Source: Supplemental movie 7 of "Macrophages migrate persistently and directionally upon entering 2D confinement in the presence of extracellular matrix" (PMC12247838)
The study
The authors place mouse bone marrow-derived macrophages in wells punched in a 1% agarose gel in a glass-bottom dish, film cells that crawl under the gel, and test how confinement and a gradient of surface-bound fibronectin affect their movement.

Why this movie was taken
It belongs to the gradient experiment. Fibronectin (250 µg/mL at source) spread under the gel from a central well. The macrophages are functionally wild-type, with no inhibitor mentioned. "(−)" means the side of the cell well facing away from the central well, so fibronectin decreases with distance from the cell well; a companion movie shows the (+) side. The caption says Zone 2, the region beyond the well edge and its immediate surroundings. Single grey panel, apparently relief contrast (20x); fibronectin is not visible. Methods give one image per 10 min for 16 h; no clock is printed. Scale bar 100 µm. Whether the cell well was the close (1.25 mm) or far (2.5 mm) one is not stated.

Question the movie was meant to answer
How do macrophages under agarose move, and in which directions, on the side where fibronectin decreases away from their well?

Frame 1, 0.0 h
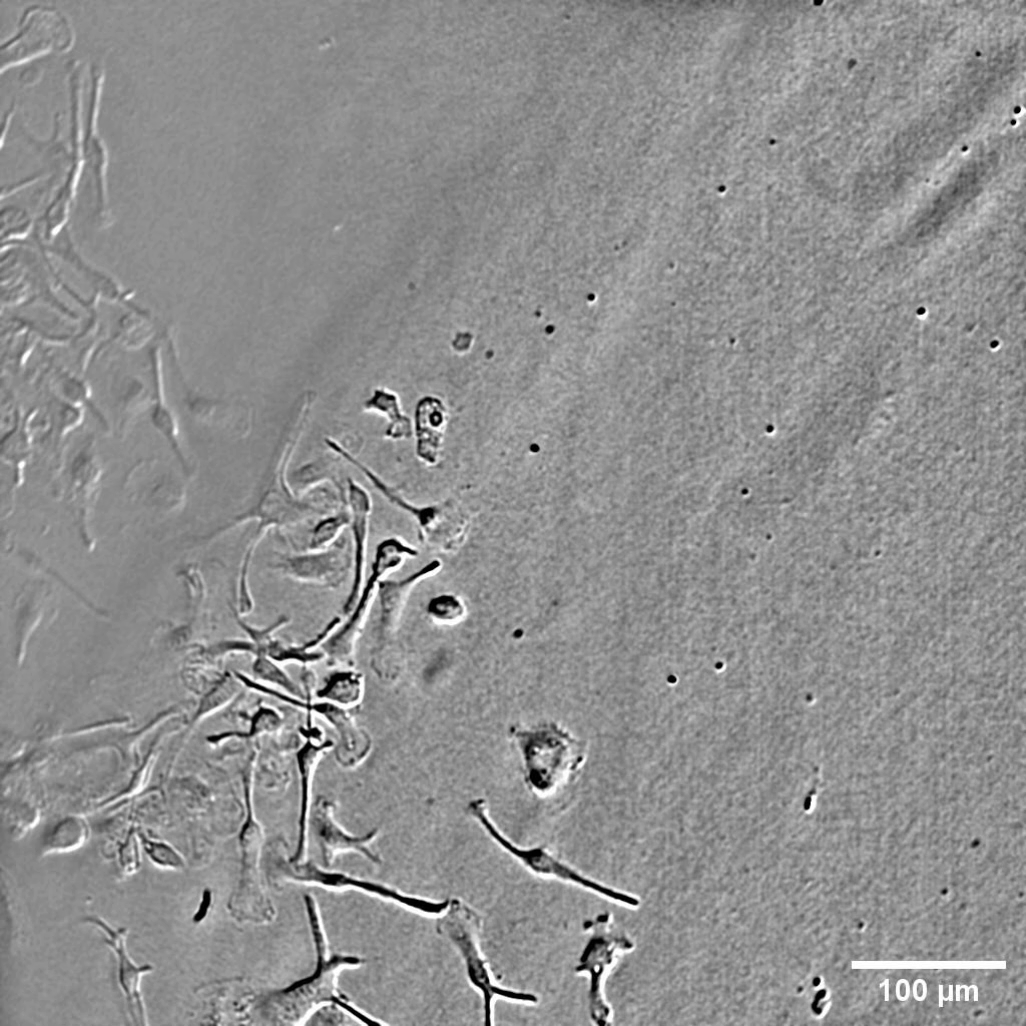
These are macrophages grown from mouse bone marrow, moving from an open well into the thin space between glass and a 1% agarose roof, which they must lift or squeeze beneath. Such cells normally advance by Arp2/3-driven actin growth at a broad lamellipodium, grip matrix through integrins, and pull the rear forward with myosin II. Fibronectin is an integrin ligand, so a surface-bound gradient could bias where protrusions hold (haptotaxis). On this (−) side, fibronectin should fall with distance from the cell well, so outward travel means moving down the gradient. The test is whether cells disperse outward anyway, stall, or turn back. The gradient itself is invisible here.

The cells are already spread and polarised, so the film starts after attachment and probably after some migration. Most crowd together on what is presumably the well side, while a few scouts lie beyond them and the more distant gel is empty of recognisable macrophages. Shapes are mixed: several cells combine a thin, flat fan with a narrow tail, others are spindles over 100 µm long or branched, and a few are compact. The long tails suggest firmly adherent rears that retract slowly, but one frame cannot show direction. The tiny dark specks are probably debris or gel defects.

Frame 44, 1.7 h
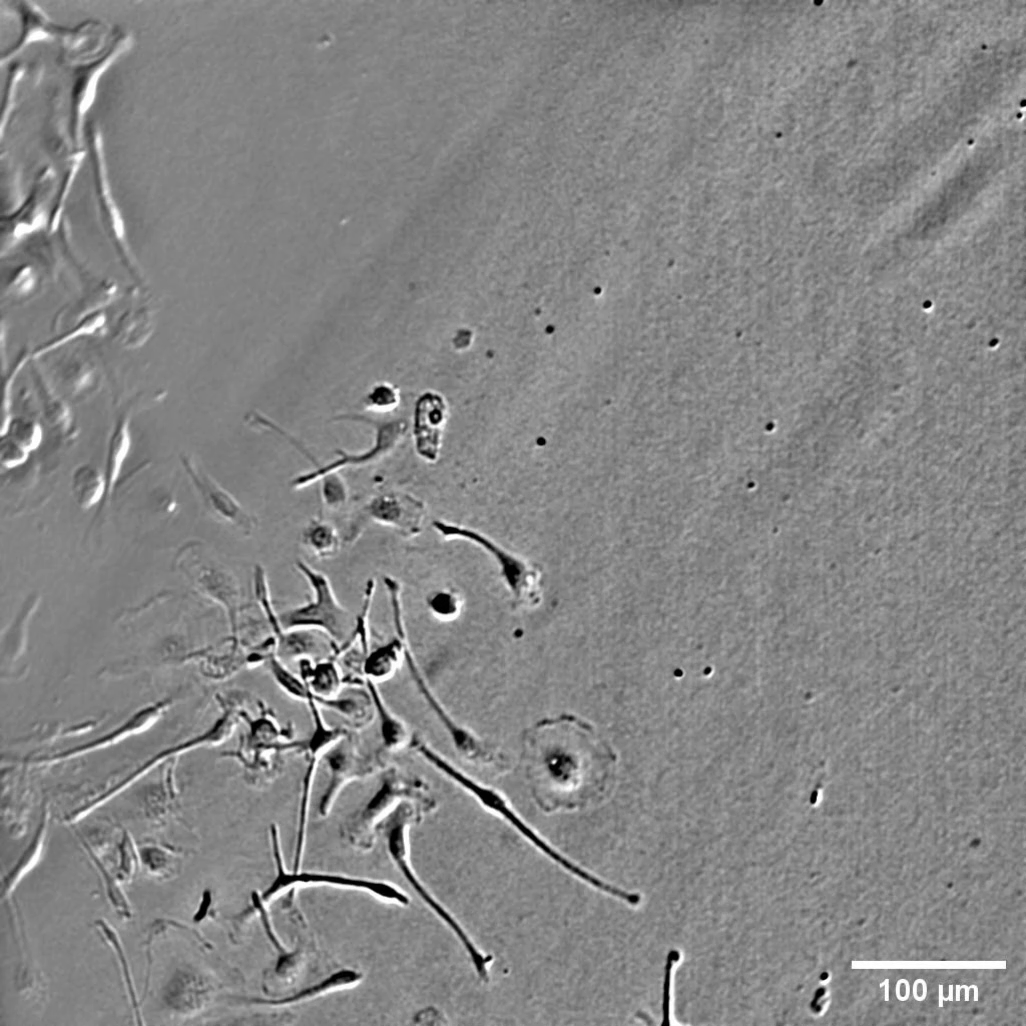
The macrophages are moving, but not in a shared direction. Two cells at the outer edge of the crowd crawl away from it behind thin leading fans. One covers roughly 70 µm, pausing midway as a short, many-armed cell before repolarising. The other advances while its tail end stays almost fixed, so it stretches past 100 µm. At least two scouts go the other way: the long spindle extends back toward the crowd with its outer tip pinned, and a fan-fronted neighbour below it also turns inward, trailing a lengthening tail.

The fixed tails support slow rear release: front actin growth probably outpaces adhesion disassembly and myosin II pulling. Another scout spreads a lamella all around and stays in place, showing that protrusion without polarity gives no travel.

Outward movement, presumably down the fibronectin gradient, is therefore possible here, but so is return. These few cells cannot separate haptotaxis from random turning or attraction to neighbours.

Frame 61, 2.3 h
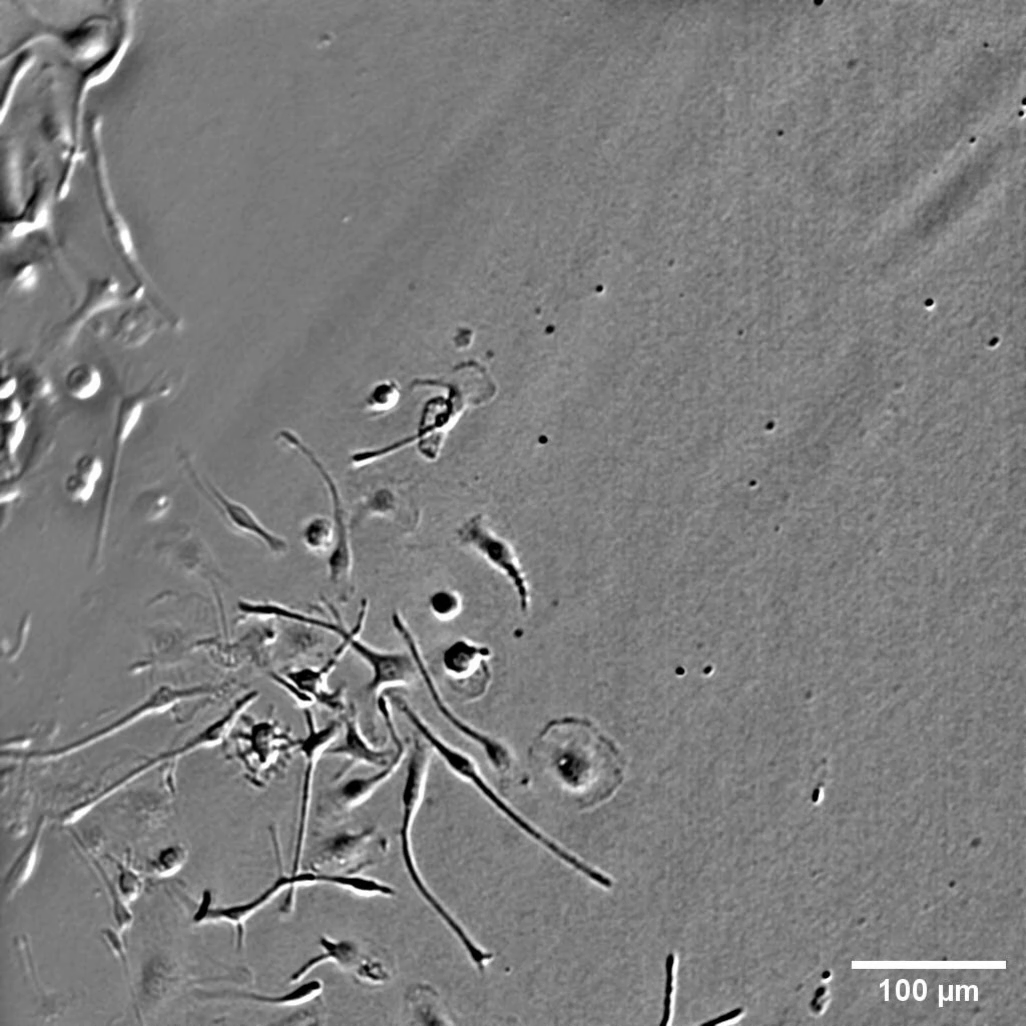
Macrophages keep crawling both ways, and one now reverses its whole polarity. This outer cell had its fan facing the empty gel. Within about 20 min the fan collapses into a thin, beaded tail, while the old rear, facing the crowd, broadens into the new front. Rac/Arp2/3 activity has probably switched ends, with RhoA and myosin II now favouring the former front. Weaker grip on sparser fibronectin could trigger this, but so could spontaneous repolarisation.

Other cells still head outward. A compact one pushes about 50 µm out of the crowd behind a small lamella. Another, farther along the crowd's edge, travels about 45 µm, squeezing past a stationary cell before opening a fan, and draws its tail in by about the same distance, so rear release can keep pace. The long inward-moving spindle also frees its pinned outer tip after 2.0 h, retracting about 20 µm, so that anchorage was temporary. Its neighbour's tail stays fixed, and the all-round-spread scout barely moves.

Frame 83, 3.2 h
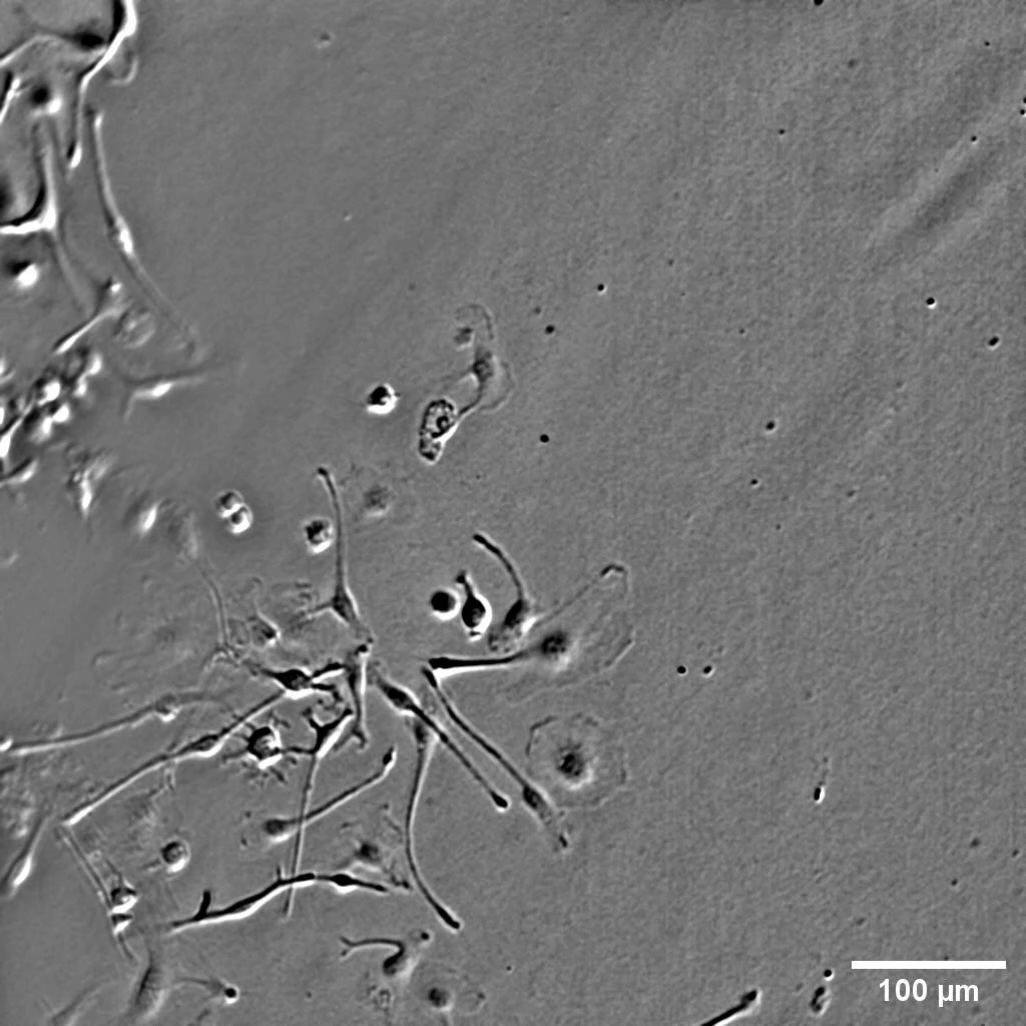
Polarity stays changeable, but rears now release and let cells translocate. A tailed, fan-fronted macrophage leaves the crowd at about 2 µm/min, its body covering about 100 µm outward. Its tail tip keeps pace behind a broad lamella, so front actin growth and rear detachment are probably well coupled. A slower neighbour also goes outward about 35 µm, tail following.

Inward travel continues too. The long spindle's outer tip retracts about 85 µm, nearly half of it between 2.5 and 2.7 h, as its body moves about 55 µm toward the crowd. This suggests tension breaking a few strong adhesions. Its neighbour's tail, fixed until now, shortens by about 30 µm.

The polarity reversal noted at 2.3 h was temporary: by 2.9 h that cell has its body facing outward and a thin tail toward the crowd. The compact cell instead loses its lamella and stalls as the fan passes close by, perhaps through contact inhibition. Repeated switching makes a strict down-gradient bar unlikely, though a weak bias remains possible.

A spindle in the crowd also divides: it rounds up by 2.7 h, pinches at 3.0 h and is two round cells by 3.2 h, so proliferation accompanies migration.

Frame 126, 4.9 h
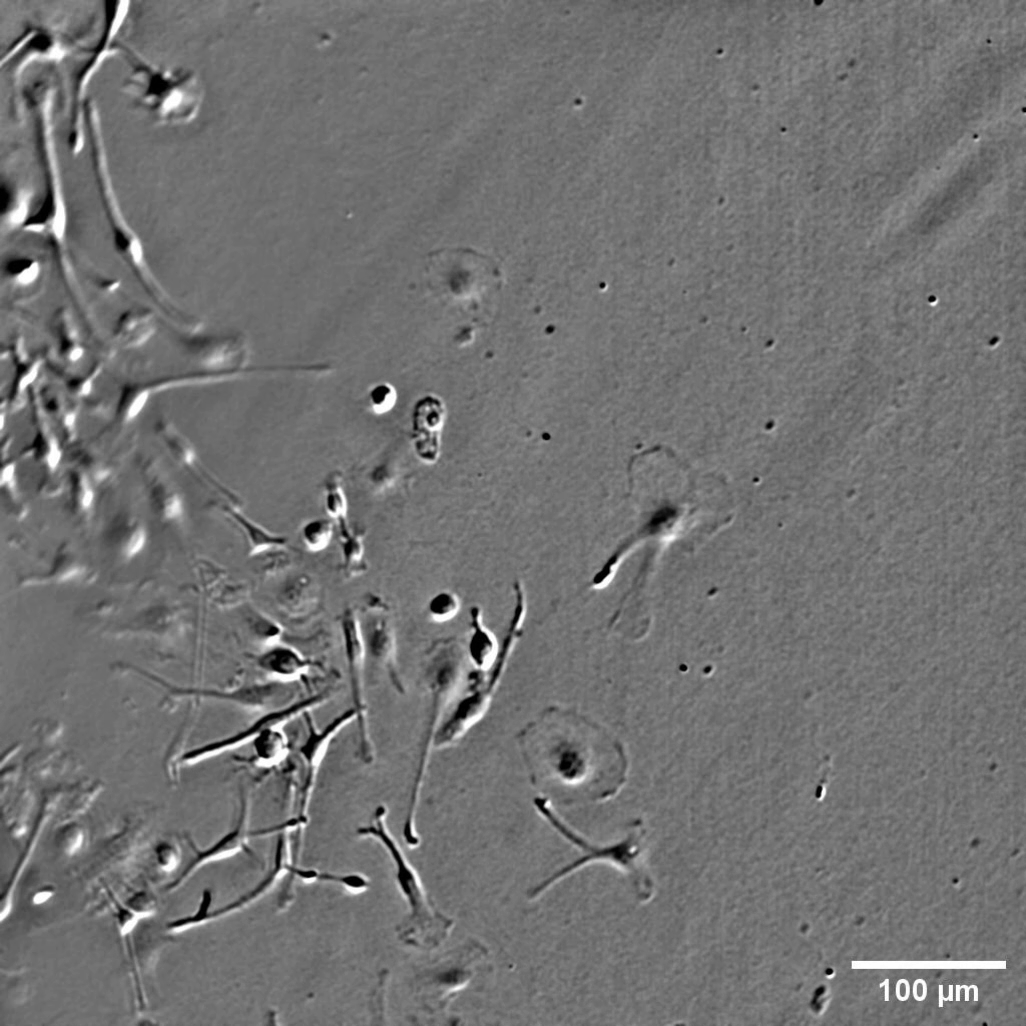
Macrophages go on dividing under the gel, so cell numbers at the outward edge grow by proliferation as well as migration. A long-tailed cell at the crowd's edge rounds up by 3.7 h, leaving a thin strand where its tail had been. By 3.8–4.0 h it is two small round cells, which elongate and spread again by 4.6–4.9 h. Rounding probably reflects adhesion disassembly and a stiffening actomyosin cortex before cytokinesis. The pair that cleaved by 3.2 h also separates, and a thin strand still links the two cells.

Outward travel goes on but does not persist. The leading fan-fronted scout moves about 90 µm by 4.0 h, then slows sharply as its lamella splits into lobes and a second process grows rearward. Its slower neighbour advances about 70 µm, then becomes three-armed, so competing fronts probably divide their traction. An upper scout draws in its tail by 4.7 h, spreads into a disc and loses polarity, joining the disc-shaped scout that has spread all round since the first hour without leaving its place. Sparser fibronectin could contribute, but spontaneous loss of front dominance would look the same.

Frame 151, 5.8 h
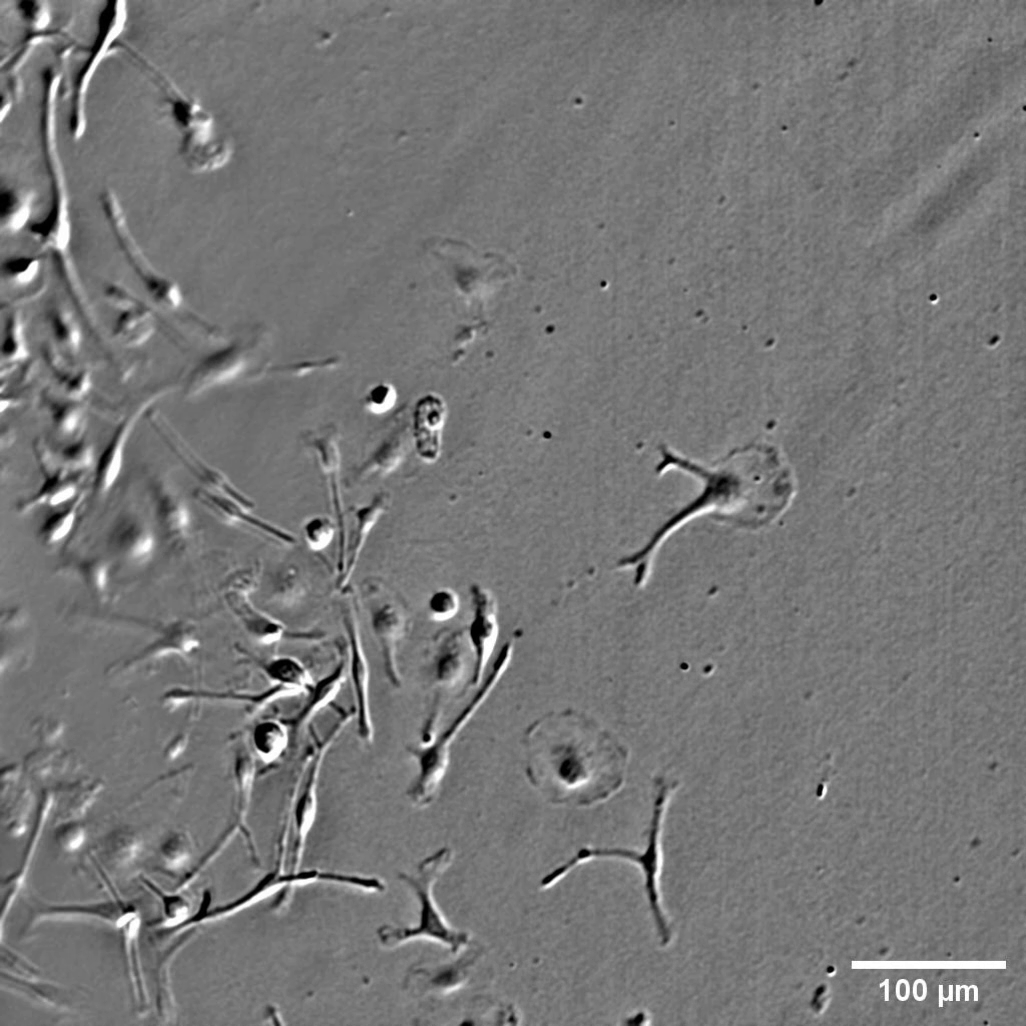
The leading macrophage regains a single dominant front and resumes outward travel. Its short rear process shortens away by 5.2 h. Near 5.4–5.5 h the lamella lobe that does not face outward collapses into a thin side arm, while the outward lobe persists as one broad fan. The body then moves about 40–45 µm, mostly after 5.4 h. Rac/Arp2/3 activity has probably concentrated at one edge, so fronts compete until one wins. Its stall was therefore not a fixed limit set by low fibronectin.

Its three-armed neighbour shows the unresolved case: its lamella is replaced by two opposing thin arms, and the body shifts only about 20 µm. A smaller fan-fronted cell also loses its fan and becomes three-armed, and the central disc-shaped scout stays put.

At the crowd's edge the presumed daughter cells stretch into spindles, one with a small fan, so they regain polarity within about two hours of division. A nearby spindle withdraws its outer tip about 35 µm and slides about 40 µm, mostly along the crowd's edge and only slightly inward. Beside it a multi-armed crowd cell, which has kept its place since the first hour, draws in its arms and is round by 5.5 h, either entering mitosis or failing.

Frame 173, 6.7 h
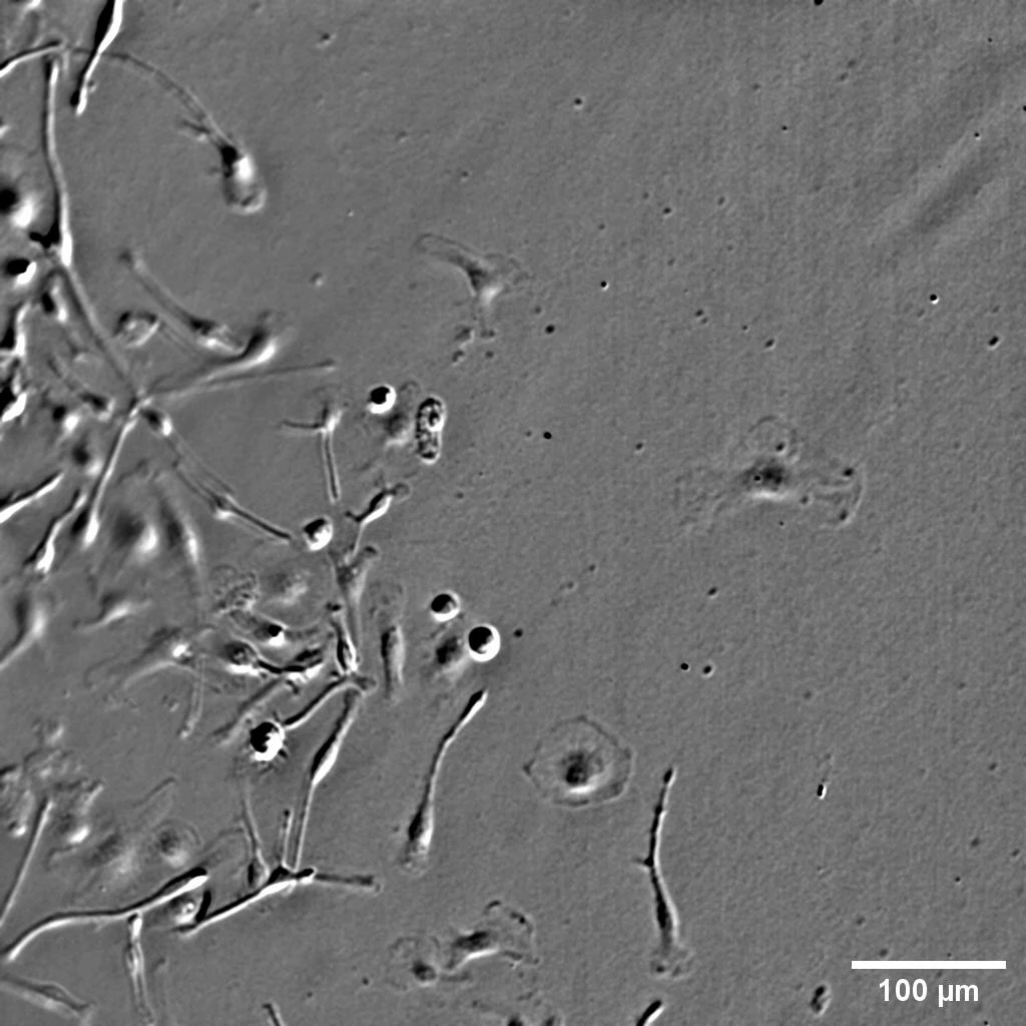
Polarity keeps resetting, so outward progress is intermittent. The leading macrophage first withdraws one of its two rear arms and moves about 30 µm outward, mostly early. From 6.4 h its single fan breaks into thin lobes facing outward, sideways and back toward the crowd, so the dominance it regained lasted only about an hour. Rac-driven actin growth is probably again spread over competing edges.

Two multi-armed cells resolve the other way. The three-armed scout shortens its crowd-facing arm to a stub by 6.5 h, and its body slides about 40 µm behind a small fan, but roughly parallel to the crowd's edge. The smaller three-armed cell draws in its arms and opens an outward fan. Near the top of the crowd, a cell travels about 40 µm outward, stretching its tail.

A spindle just beyond the crowd rounds up between 6.1 and 6.5 h, probably entering mitosis as adhesions disassemble; no division is visible yet. The disc-shaped scout stays put.

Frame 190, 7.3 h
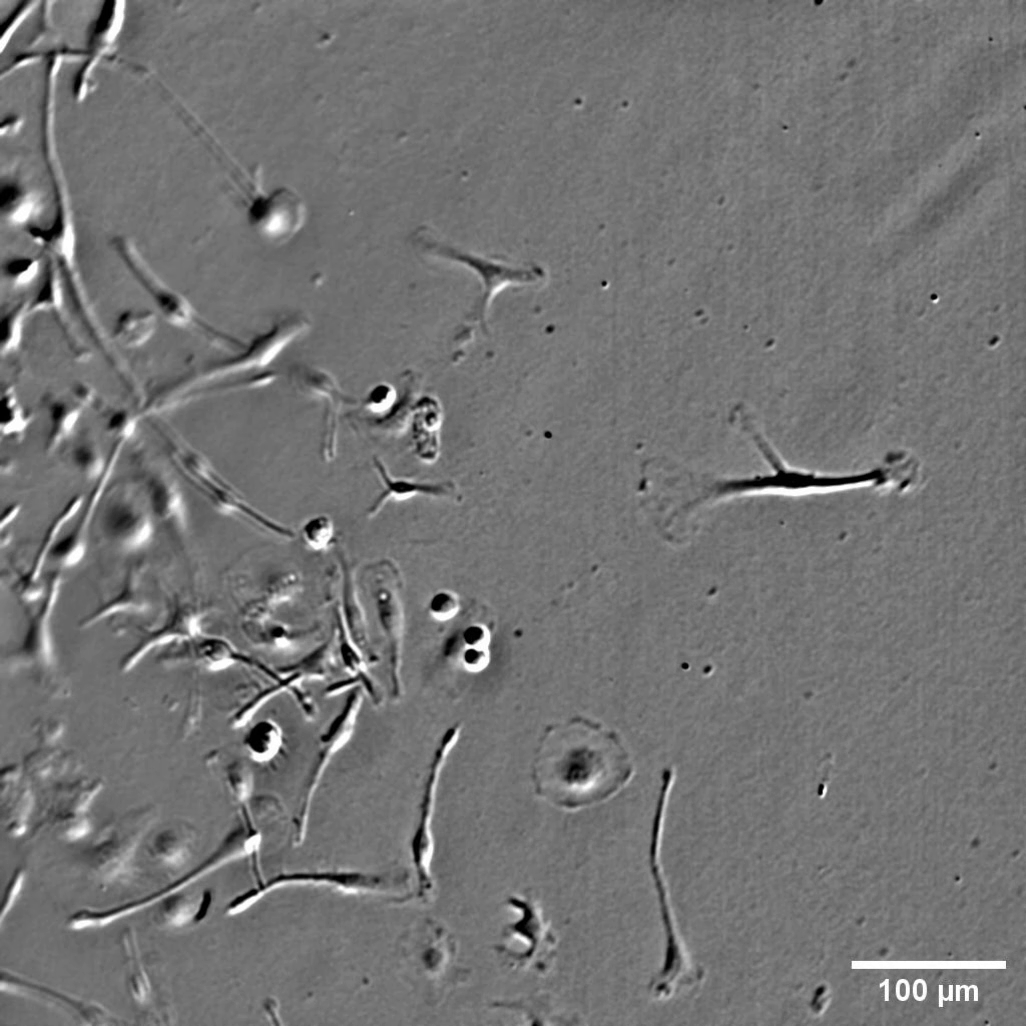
The leading macrophage is now pulled between two fronts. By 7.0 h it has one fan facing outward and another facing the crowd, and by 7.3 h it has stretched from about 120 to 180 µm into a taut cable, while its centre shifts only about 10–15 µm outward. The outward fan advances, then narrows to a small ruffled tip by 7.3 h. Both ends presumably hold through integrins, so tension rises without much travel and neither front has yet won.

The rounded cell just beyond the crowd cleaves into two by 7.0 h, confirming mitosis; the daughters remain round.

Nearer the crowd, the upper tailed cell moves about 35 µm outward as its tail thins to a fine strand, and a horizontal spindle slides about 30 µm outward. The former three-armed scout, now a spindle, instead travels about 35 µm parallel to the crowd's edge. Against this, a long process withdraws about 35–40 µm toward the crowd after 7.0 h, and a fan-fronted scout crumples into a compact body. Movement down the presumed gradient therefore continues, still limited by unstable polarity. The central disc-shaped scout stays put.

